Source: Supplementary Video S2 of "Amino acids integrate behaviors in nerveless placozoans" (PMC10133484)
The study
The authors film the behaviour of Trichoplax adhaerens (Grell's strain H1), a small, flat, irregularly shaped placozoan with three cell layers and no recognised neurons or muscles. They record locomotion and feeding with and without food, and test how added amino acids, ATP and altered seawater salts affect them.

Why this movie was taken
It is part of the baseline description of behaviour on food, with no drug added. The animal is in a dish of artificial seawater on a thin biofilm of the filamentous cyanobacterium Oscillatoria, its food. The thin dark threads are cyanobacterial filaments; the broad granular body is Trichoplax. A second dark body at the right edge is not labelled. Single panel, transmitted light, no fluorescent marker. Stated magnification 200X, played as a 300X time-lapse; 254 frames cover about 42 min, so about 10 s per frame (calculated). No printed clock or scale bar.

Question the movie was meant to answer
How do the animal's position, outline and body area, and the biofilm around it, change over time on a food substrate?

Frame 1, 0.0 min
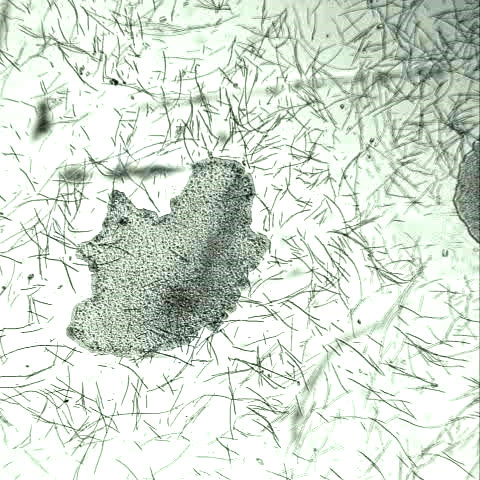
The animal is a Trichoplax lying on its food, and its body is a flat sheet with no fixed front or symmetry. A thin upper epithelium covers a middle layer of fibre cells, and the lower epithelium faces the cyanobacteria. From work on other placozoans, ciliated cells of the lower epithelium drive gliding, while cell contraction and local differences in crawling direction reshape the edge. When food is detected, the animal typically slows or pauses and flattens; lipophil cells release material that lyses prey beneath it, and the lower epithelium takes up the products. Secreted peptides probably help coordinate this without synapses. The movie asks how these behaviours alter position, outline, area and biofilm when food is everywhere.

At the start, the animal is broadly spread, with blunt lobes, small marginal projections and a deep notch, so different stretches of edge are probably extending and retracting independently. Some filaments show through its paler parts, consistent with food lying beneath the body. The darker band and faint reddish patch may mark thicker tissue or ingested pigment, which one frame cannot separate. Intact filaments surround it, with sparser patches beside parts of its margin, but prior grazing cannot be told from uneven growth, nor gliding from pausing.

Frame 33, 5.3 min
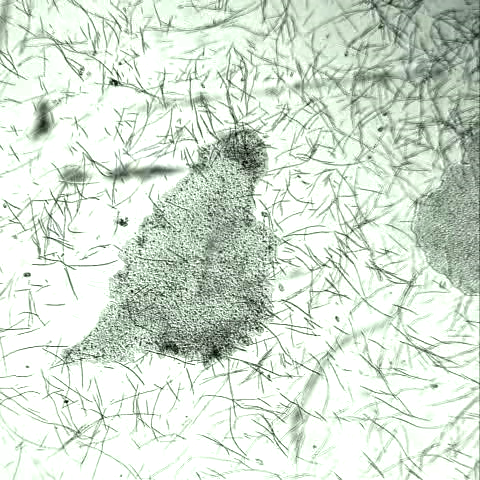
The animal switches from fast reshaping to a spread, nearly stationary posture, the pattern expected of a feeding pause. Until 1.3 min it withdraws two lobes and its body area shrinks by nearly a fifth, while tissue near the opposite margin darkens. By 1.8 min it has sent a narrow lobe back toward the filaments it had left and drawn another corner into a point. It then broadens beyond its starting area, and from 2.7 min its outline barely shifts.

The dark zone peaks near 1.8 min and disperses as the body spreads, so it was probably mostly tissue bunched by contraction and then flattened, rather than fixed pigment. A smaller dark focus now forms at the extended tip, suggesting local contraction or folding while the rest stays flat. Lysis beneath the body is plausible but not shown: vacated ground is sparse, yet some filaments survive there. The neighbouring body, probably another Trichoplax, withdraws almost out of view by 1.0 min, then advances and stops by 2.0 min, in step with this animal. Pausing Trichoplax often induce neighbours to pause without contact (PMC5612019), but similar timing alone does not show signalling.

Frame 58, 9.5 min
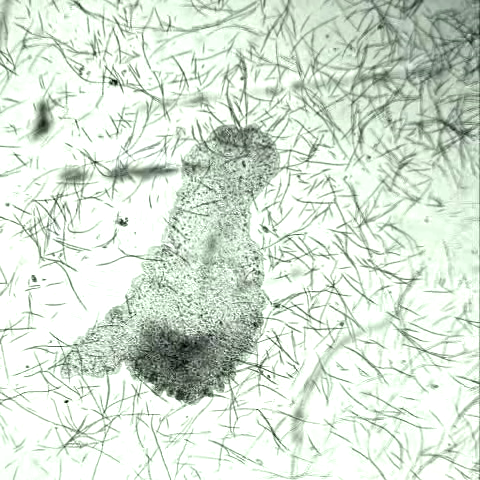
The animal ends its pause with a brief contraction and re-spreads almost in place, redistributing tissue along its length rather than gliding off as a unit. Until 6.6 min the outline barely shifts, while tissue darkens at the far tip and the opposite margin, probably as local contraction thickens it. The change is fastest between 7.3 and 8.1 min: the waist narrows, the thickened end bulges onto fresh filaments, and the side lobe widens into a paddle over nearly bare ground, then shrinks by 8.8 min. Body area dips by about a tenth at 8.0 min and exceeds its earlier level by 9.5 min. The tip has then spread and paled while the opposite end stays dark, so regions contract and relax on separate schedules. Fibre cells and epithelial contraction could bunch the tissue, with cilia pulling edges in different directions; neither is resolved here.

Ground uncovered beside the waist is largely free of filaments, which fits lysis beneath the body, although its earlier filament cover is unknown. The neighbour withdraws from view by 7.3 min, without having made contact.

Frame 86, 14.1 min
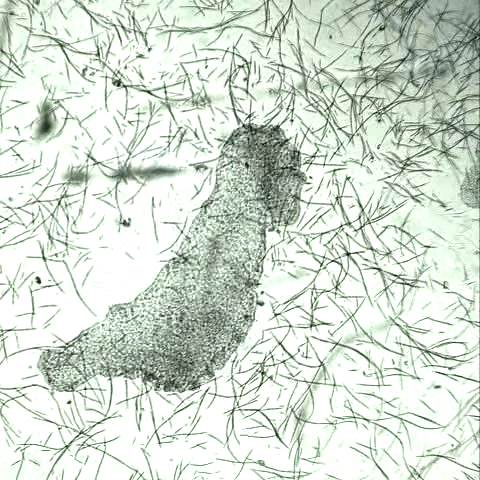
The animal goes through a second feeding-like pause, then contracts and resumes crawling with its two ends pulling in different directions. Until about 12.6 min its outline hardly changes, while the dark tissue at its broad end pales and evens out. This relaxation without displacement supports reversible bunching over a fixed pigment store. From 11.8 min the far end darkens in turn, probably by local contraction or folding.

Between 13.3 and 14.1 min, the fastest phase, that end shifts sideways and sends a lobe onto fresh filaments, while the side lobe, lengthening since 12.6 min, advances onto filaments at the other end. The body between them narrows and its scalloped inner margin becomes smooth. Opposed ciliary traction could stretch the sheet this way, but body area falls by about a tenth and the tissue darkens overall, so contraction is probably acting too.

The ground it uncovers along this margin is sparse, although filaments showed through the tissue there earlier. That strengthens the case for lysis, but filaments may have been dragged along. The neighbour re-enters by 11.8 min, still without contact.

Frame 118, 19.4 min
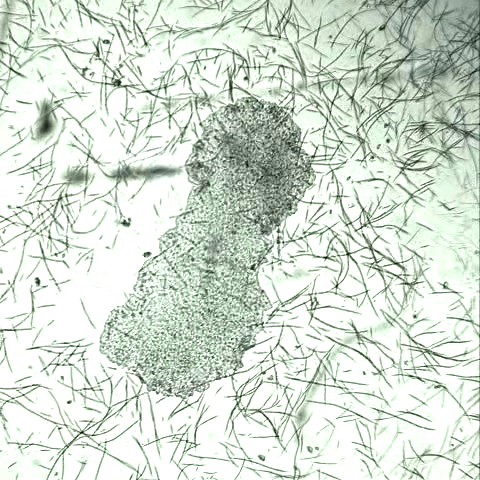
The animal abandons its side lobe, consolidates into one elongated body, and spreads into a third feeding-like pause. By 14.9 min the lobe has thinned and the far end has darkened and rounded up. By 15.9 min the lobe is withdrawn, leaving a narrow body, while the far end advances onto fresh filaments. The tug between ends is therefore resolved by retraction, probably through contraction plus a change in local ciliary traction; body area is smallest near 15.2 min.

By 16.8 min the broad end has widened and paled and body area has recovered by about a quarter, as expected if contracted tissue relaxes and flattens. The outline then barely shifts, but the far end's dark foci outlast the spreading. The stronger one deepens until 18.1 min, then fades within about half a minute, so it is probably a fold or local contraction. In other work, Trichoplax form deep ventral folds after lysing algae (PMC4558020).

Filaments remain where the lobe lay, so brief coverage need not clear food. The broad end meanwhile spreads back over sparse ground beside its inner margin, so the animal does not strictly avoid food-poor areas. The neighbour is out of view by 15.9 min.

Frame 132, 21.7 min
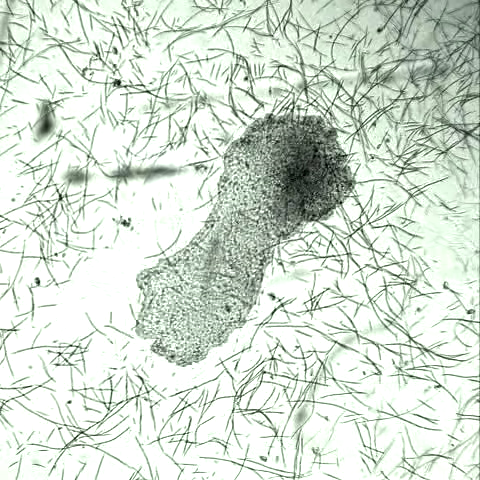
The animal ends its third pause and, unlike at the earlier restarts, moves much of its body in one direction. Its denser end first narrows while tissue bunches into a dark focus near one side, from 20.3 to 20.9 min. Both ends then shift together: by 21.7 min the denser end has advanced sideways onto fresh filaments, and the paler end has retracted and narrowed. Cilia across the lower epithelium are probably now pulling in more nearly the same direction, while contraction gathers the trailing tissue.

Body area falls as the dark zone intensifies and shifts within the leading end. This again fits tissue thickening or folding better than a fixed pigment store, although some ingested pigment could contribute.

The ground vacated by the paler end, where the animal had paused, is mostly bare, whereas filaments survived beneath the briefly held side lobe. That fits clearance increasing with time covered, but part of this ground was sparse already, and displaced filaments remain possible.

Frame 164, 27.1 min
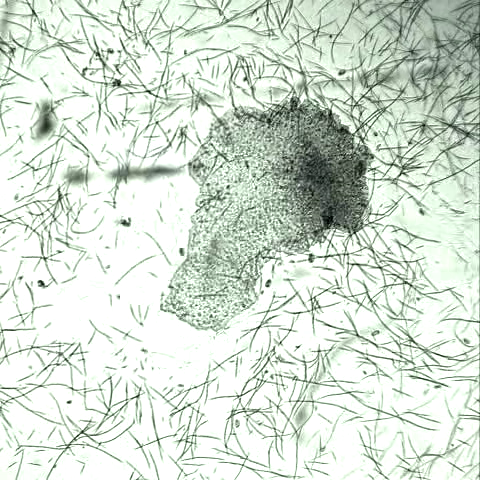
The animal turns its one-directional advance into a fourth feeding-like pause, broadening its denser end over food. By 22.6 min the paler end has withdrawn sharply, while the denser end intensifies and sends a new lobe toward its inner side; body area is smallest at about 22.3 min. By 23.6 min the dense end has spread further onto filaments and the paler end partly re-extends, so retraction was reversible. The paler end keeps lengthening and widening until about 25 min.

The outline barely shifts only from then until 26.2 min. The dark zone disperses by 25.2 min, as the body finishes spreading, and re-forms toward the outer margin by 27.1 min. Tissue therefore keeps redistributing inside a nearly still body. In other work, feeding Trichoplax show internal churning involving ventral epithelium and fibre cells (PMC4558020); that may contribute here. One small marginal focus persists from 23.6 min, perhaps a stable fold or trapped material.

Filament-like streaks remain visible through the new lobe for minutes, so any clearance there is incomplete. By 27.1 min the paler end retracts again, uncovering mostly bare ground and perhaps ending the pause.

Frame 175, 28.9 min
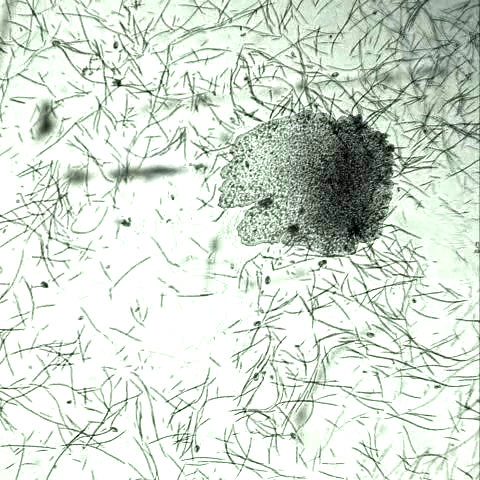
The animal ends its fourth pause by contracting: it hauls in its pale end and then crawls outward with its dense end leading. The pale end narrows steadily until 28.2 min. The dense margin first makes a short probe onto filaments, bulging out at one corner by 27.7 min and pulling back by 28.1 min. The pale end is then drawn in fastest, splitting by 28.6 min into two lobes around a deep cleft, so neighbouring stretches of trailing edge probably detach or contract unequally. Over the same minute the dense margin advances again, and this time holds its ground.

The dark zone first gathers centrally, fades at 28.2 min, then re-forms as a dense band behind the leading margin; over the interval body area falls by about a third. Contraction, relaxation and renewed bunching fit this better than fixed pigment, with ciliary traction probably supplying the forward pull.

The persistent marginal focus appears to travel with the body, and new foci form beside the cleft, favouring folds or carried material over debris fixed to the dish. The vacated ground is mostly bare, but at least one filament remains, so any lysis there was incomplete.

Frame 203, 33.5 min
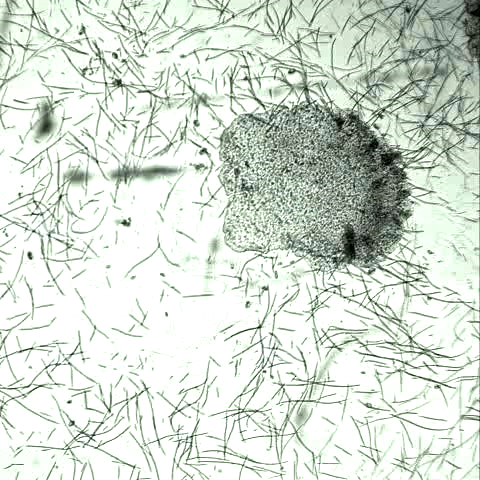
The animal completes its short outward advance, then relaxes into a fifth feeding-like pause. Its dense margin moves onto fresh filaments while the pale end retracts until about 29.9 min, when the body is at its most compact in the movie so far. The spreading that follows is fastest until 30.9 min and regains more than 40% in area by 31.4 min. The pale end extends back over mostly bare ground it had just vacated while the leading margin largely holds its place. This rebound fits relaxation and flattening of contracted tissue, probably with local ciliary pull rearward, rather than continued gliding.

The dense band gathers into one off-centre focus at 30.4 min, then disperses until only the leading rim stays dark by 33.5 min. The cleft opens out and its foci vanish by 30.4 min, favouring transient folds there over carried material. The scalloped rim keeps its own foci, perhaps puckers or tissue bunched against filaments. Prey lysis beneath the animal remains unresolved. The neighbour re-enters at the edge of view by 30.4 min, without contact.

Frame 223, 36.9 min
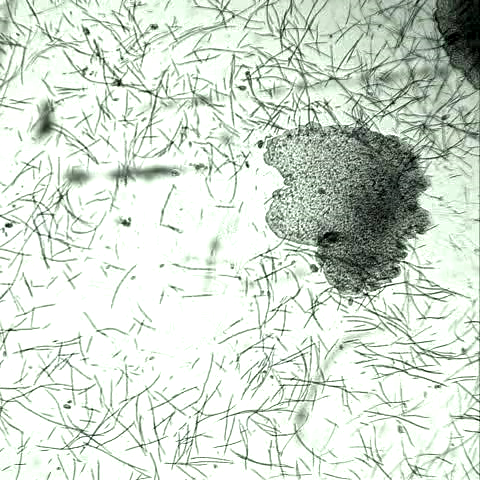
The animal ends its fifth pause by relaxing its puckered rim, then crawling outward again while its pale end is hauled in. Until 34.7 min the outline barely shifts. The pale margin then notches into a cleft by 35.2 min, flattens out by 36.4 min and indents again by 36.9 min, so neighbouring stretches of trailing edge probably contract and release unequally. Meanwhile the dense end pushes a new lobe sideways onto filaments from 35.7 min, and its outer margin advances. Pale-end withdrawal is fastest after 36.4 min.

Dark tissue moves from the rim into a broad band behind it as the rim foci fade, which favours puckers over carried material. The large focus near the inner corner disappears by 35.7 min. Another appears by 36.9 min where the new lobe meets the body, probably a fold formed as the two regions pull differently.

The ground vacated by the pale end is mostly bare, but much of it was bare before this pause, so it adds little evidence for lysis. The neighbour advances without contact.

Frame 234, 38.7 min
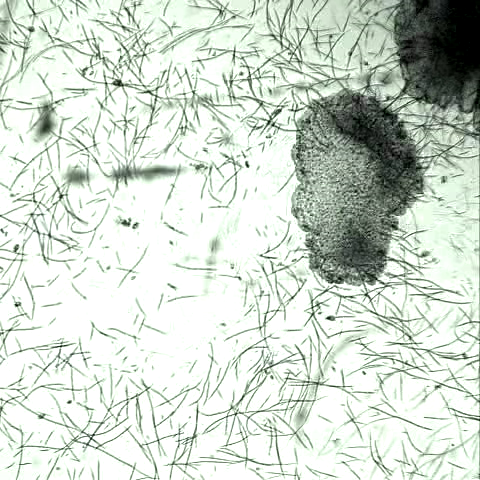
The animal keeps moving and contracts toward its low for this cycle while changing axis: it hauls in its pale end and comes to lie broadside, its flank advancing onto the denser filaments on the neighbour's side. The side lobe lengthens first, until 37.2 min, then shortens by 37.8 min as the opposite flank advances onto food. Opposed ciliary pulls could lengthen the body, but area is near its minimum and the tissue darkens overall, so contraction across the new axis probably dominates.

The large corner focus fades by 37.3 min. A deep cleft with a focus at its apex forms between pale end and lobe by 37.8 min, opens out by 38.3 min, indents briefly at 38.5 min and leaves a nearly straight trailing margin. This supports transient folding where regions move differently. Dark tissue spreads, then regathers behind the advancing flank by 38.7 min, with a smaller patch in the narrowing lobe.

The retreating pale end uncovers a strip that carried plentiful filaments near 10 min, before the body spread over it. Filament cover there has since dropped by roughly 70%, while cover on untouched ground is steady, so filaments were lost under the body. Lysis is the likely cause; dragging remains possible. The advancing margin briefly indents at 38.3 min, exposing filaments, so brief coverage need not clear food. The neighbour approaches rapidly after 37.5 min, but a gap remains; mutual attraction cannot be told from a shared response to food.

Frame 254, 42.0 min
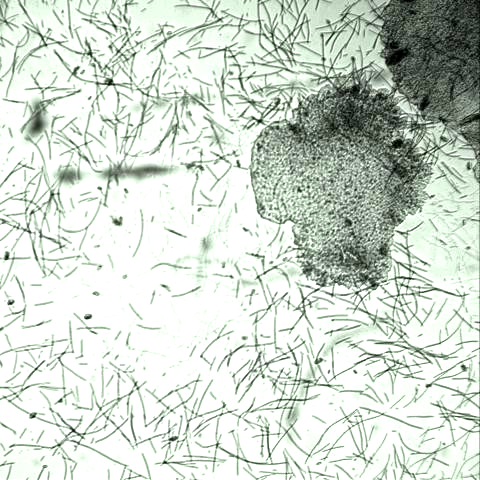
The animal stops its broadside advance and relaxes into a sixth feeding-like pause, ending the movie spread wide. The dense band behind its leading flank intensifies until 39.2 min. The opposite, pale flank extends fastest between 38.8 and 39.8 min, pushing a smooth-edged lobe back over sparse ground while the leading flank holds its place on the food; body area grows by about a quarter. As at the fifth pause, this fits contracted tissue flattening, probably with local ciliary pull rearward. From 40.3 min the outline barely changes, but the band keeps fading, so internal relaxation outlasts the spreading.

A dark focus at the narrow end forms by 40.8 min, peaks at 41.5 min and is still strong at 41.8 min, probably a local contraction or fold. A filament-like streak shows through the new lobe over the same time. Both are missing from the final frame, but the view and focus jump there and some record may be missing, so neither loss can be timed or assigned to lysis.

The neighbour also pales, probably flattening as it slows, and a narrow gap remains. Similar timing again fits shared food as well as signalling.

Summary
A Trichoplax has no recognised neurons or muscles. It probably reshapes itself through ciliary traction under the lower epithelium plus contraction of epithelial and fibre cells; none of these is resolved here. On food, this animal repeated one cycle six times: it contracted and darkened while crawling or reshaping, then spread, paled and held a feeding-like pause. The outline was nearly still near 2.7–6.6, 9.5–12.6, 16.8–19.7, 25–26.2 and 31.4–34.7 min, and from 40.3 min. Between pauses, parts of the body worked semi-independently: the ends pulled apart at 14.1 min, and the side lobe was withdrawn by 15.9 min. From 20.9 min, most of the body advanced together onto food-rich ground, hauling in its pale end by 28.9 min, then turning broadside by 38.7 min. Darkening rose as area fell and reversed on spreading, which fits thickening better than fixed pigment. Near 31 and 39.8 min, the body spread back over sparse ground while its food-side edge held. A neighbour moved in step early on and came close late, without visible contact.

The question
The movie answers position, outline and area clearly, and the biofilm part in good measure. The animal's centre shifted by about one body diameter toward denser filaments (0.0 to 42.0 min). Its outline went from broad and notched (0.0) to elongated (14.1), bent (27.1), rounded (33.5) and broad with a lobe (42.0). Area was smallest near 1.3, 8.0, 15.2, 22.3, 29.9 and 38 min, down by roughly 10% to over 40%, and recovered on each spreading. The last two plateaus were about a fifth smaller than the fourth, so the recovery was not complete. Ground covered for long periods early on kept filament cover near a third of that on untouched ground. One strip that was filament-rich near 10 min lost roughly 70% by 38 min after being covered, while briefly covered ground changed little. Filaments were therefore lost under the body; lysis is likely, with displacement not excluded.

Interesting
First, contractions came every 7–8 min. This could reflect an internal feeding cycle, or the time needed to exhaust local food. In the authors' food-free film, an animal spontaneously doubled in area, paled and shrank back once, and repeated such cycles after glutamate was added, so the cycle itself does not require prey. Confidence in the rhythm is moderate, from one animal. Tracking many animals across food densities would test the timing; a food-driven interval should change with density.

Second, the food-side margin was scalloped and dark, while the margin over sparse ground was smooth and pale (33.5, 42.0 min). Filaments may snag the rim, or food contact may trigger local contraction. In other work, pulverised algae made Trichoplax pause but charcoal and cellulose particles did not (PMC5612019), favouring chemistry for pausing; rim puckering is untested. Inert fibres or one-sided food extract could separate the two.

Third, single filaments appeared on nearly bare ground by 33.5 and 42.0 min, yet its overall filament cover stayed flat from 29 to 42 min. Oscillatoria-like filaments glide (PMC4561352), and the pattern on untouched ground kept rearranging here, so single filaments may re-enter, but the feeding trail was not refilled within this time. Confidence is moderate. Tracking single filaments, with and without the animal, would test this.

